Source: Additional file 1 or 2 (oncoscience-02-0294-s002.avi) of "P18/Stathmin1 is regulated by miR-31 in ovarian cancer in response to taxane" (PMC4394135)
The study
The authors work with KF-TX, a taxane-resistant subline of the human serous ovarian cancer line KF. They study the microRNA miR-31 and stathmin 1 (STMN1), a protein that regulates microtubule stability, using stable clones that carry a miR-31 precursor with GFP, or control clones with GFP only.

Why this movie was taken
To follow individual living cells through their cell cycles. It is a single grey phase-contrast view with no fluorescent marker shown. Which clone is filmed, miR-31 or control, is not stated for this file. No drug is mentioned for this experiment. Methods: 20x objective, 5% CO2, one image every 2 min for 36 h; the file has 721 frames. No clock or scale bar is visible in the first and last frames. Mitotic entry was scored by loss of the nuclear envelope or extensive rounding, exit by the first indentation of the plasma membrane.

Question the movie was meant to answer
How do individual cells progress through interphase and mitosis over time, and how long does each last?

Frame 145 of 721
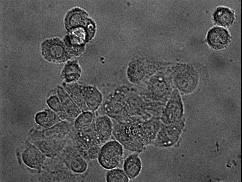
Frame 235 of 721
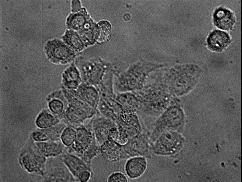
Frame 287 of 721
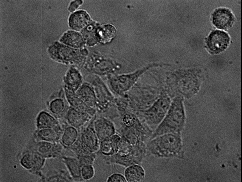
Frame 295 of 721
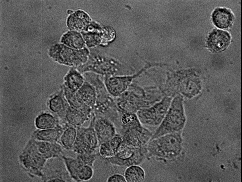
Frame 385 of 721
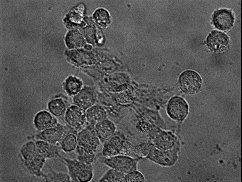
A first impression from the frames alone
Possible two successive reductive divisions: large sphere to two bodies, then one of those to two smaller lobes. The notes treat the break-up of the large round cell (about 177-235) and the cleavage at the right island's base (381-387) as separate events. They happen in nearly the same place. The two granular bodies left by the large cell stay at the base (247-330) and by about 371 look like two smooth abutting domes. The cell that stretches and is pinched by 387-391 is in that spot. Body size seems to fall at each step: one of the largest spheres, then medium domes, then very small lobes that do not visibly grow. If the lineage holds, a product of the first event divided again after only about 150-200 file frames, too short for an ordinary full cycle on the shorter time scale. It would also argue against the first event being death. Possible causes are reductive division of a polyploid cell, or a first event that only separated two cells already nested or stacked. Identity between frames is inferred.

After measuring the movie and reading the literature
Cell splits, then one part divides again
In one case, a large round cancer cell, or two cells packed as one, came apart into at least two bodies, and one body that probably descends from it divided about 170 movie frames later into two small cells; the chain of descent is only partly supported, and DNA content was not visible.

Two tests limit this finding. DNA content cannot be measured in unlabelled phase contrast, so 'reductive' is untested. The lineage test gave a mixed answer: tracking backward from the dividing dome reached the expected body at 279 in 45 of 45 starts, but forward tracking reached the dome in only 5 of 45, and tracking from 279 back to 219 held in 20 of 45. There is one candidate sequence in two movies.

What is seen? A sphere about 24 px across lies between the cell islands. Its texture is uniform from about 111, as in a mitotic cell, though no chromosomes show. At 187-219 its rim is lost and two granular bodies stand in its place, with fitted volumes adding to about 84% of the sphere. They persist, so death is unlikely. No tidy furrow is visible and violent blebbing follows; untidy blebbing divisions also occur in the control movie.

A rival gains support. In frames 3-61 a bright round body sits on or in the cell that becomes the sphere, and an inner ring shows at 195-211. Two packed cells may simply have separated.

The second event is clean: the right dome is round at 381, stretched at 383-385 and two lobes by 387. Small bodies remain there to 713. The left body stays alongside and seems two-lobed, so the first event may have given three units.

By eye I follow the upper-right granular body into the dome, with overlap at 297-335. I put descent from the sphere at about 65%.

Size steps down, about 7,200, then 2,800, then 800-1,300 px3, but fits of overlapping bodies are poor and growth between events is not excluded. Smaller daughters are what cleavage gives.

The interval, about 170 file frames, is 8.5 h or 5.7 h depending on the clock. It falls within the wide bars of the paper's interphase plot. Yet 0 of 6 other followed daughters, four here and two in the control, divided within about 245-290 frames. That makes the interval unusual here, and also weighs towards the packed-cell or mistaken-lineage rivals.

Fig 6C identifies the field as miR-31 clone #1 and does not mark this cell; supplement pages 2-5 hold no live imaging. The nearest opened paper, PMC6721694, already counts further divisions after abnormal mitosis. What remains is one unlabelled example in an untreated clone; no effect of miR-31 is claimed.

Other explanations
(a) Two nested or stacked cells separated, then one divided: about 30%. For: at 3-61 a bright round body sits on or inside a ringed host where the sphere forms, and fades into it by about 75-107; inner ring at 195-211; it needs no short cycle. Against: from 111 to 170 one smooth rim, uniform texture, no second outline.
(b) Lineage mistake: about 20%. For: overlap at 297-335, forward tracking 5/45, 279-219 tracking 20/45. Against: backward 45/45; left body separately tracked 39/45 and 40/45; no arriving cell seen.
(c) First event is death with fragments: about 5%. Against: bodies re-round and stay for hundreds of frames.
(d) Second event only a shape change: under 5%; two lobes stay apart.
(e) Focus or splice artefact: under 5%; no duplicate kept frames, median global shift 0.14 px.

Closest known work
Nearest, opened: PMC6721694. Live imaging of heat-shocked MGC-803/MCF-7; of 36 progeny from bipolar divisions after mitotic slippage (MGC-803), 14 divided bipolar again, 9 multipolar, 13 died. Same: abnormal mitosis then a further division of a product. Differs: heat stress, other lines, known slippage route, 36 cells against one here.
PMC5177773, opened: paclitaxel-induced giant ovarian cancer cells release small daughters that regain mitosis. Same: ovarian, size reduction. Differs: drug, weeks, budding, fluorescent nuclei.
PMC5505699, opened: mitosis-linked cell-in-cell formation, relevant to rival (a); passages read report mostly inner-cell death, and I saw no release-then-division there.
Abstracts only: PMC4137091 (budding giant ovarian cells, stathmin), PMC9957731, PMC13267767.
Left as new: only one unlabelled example in an untreated miR-31 ovarian line with a possible short interval; no new principle.

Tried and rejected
Multi-start tracking: strong backward (45/45), failed forward (5/45); reported as a mixed result, not proof. Circle-fit volumes: unreliable on overlapping bodies and locked at the 7 px minimum on some known large spheres, so no population size comparison. Bright vertical line in the right dome at 371 as a metaphase plate: one frame only, possibly the dome boundary; dropped. 'Too short for any cycle': rejected on the paper's interphase numbers, though 0 of 6 other daughters here divided so soon. A control cell that rounded at about 505 might descend from the pair at 131; its ancestry is unclear, so not counted. Not possible here: DNA or nuclear counts, membrane label, true clock.

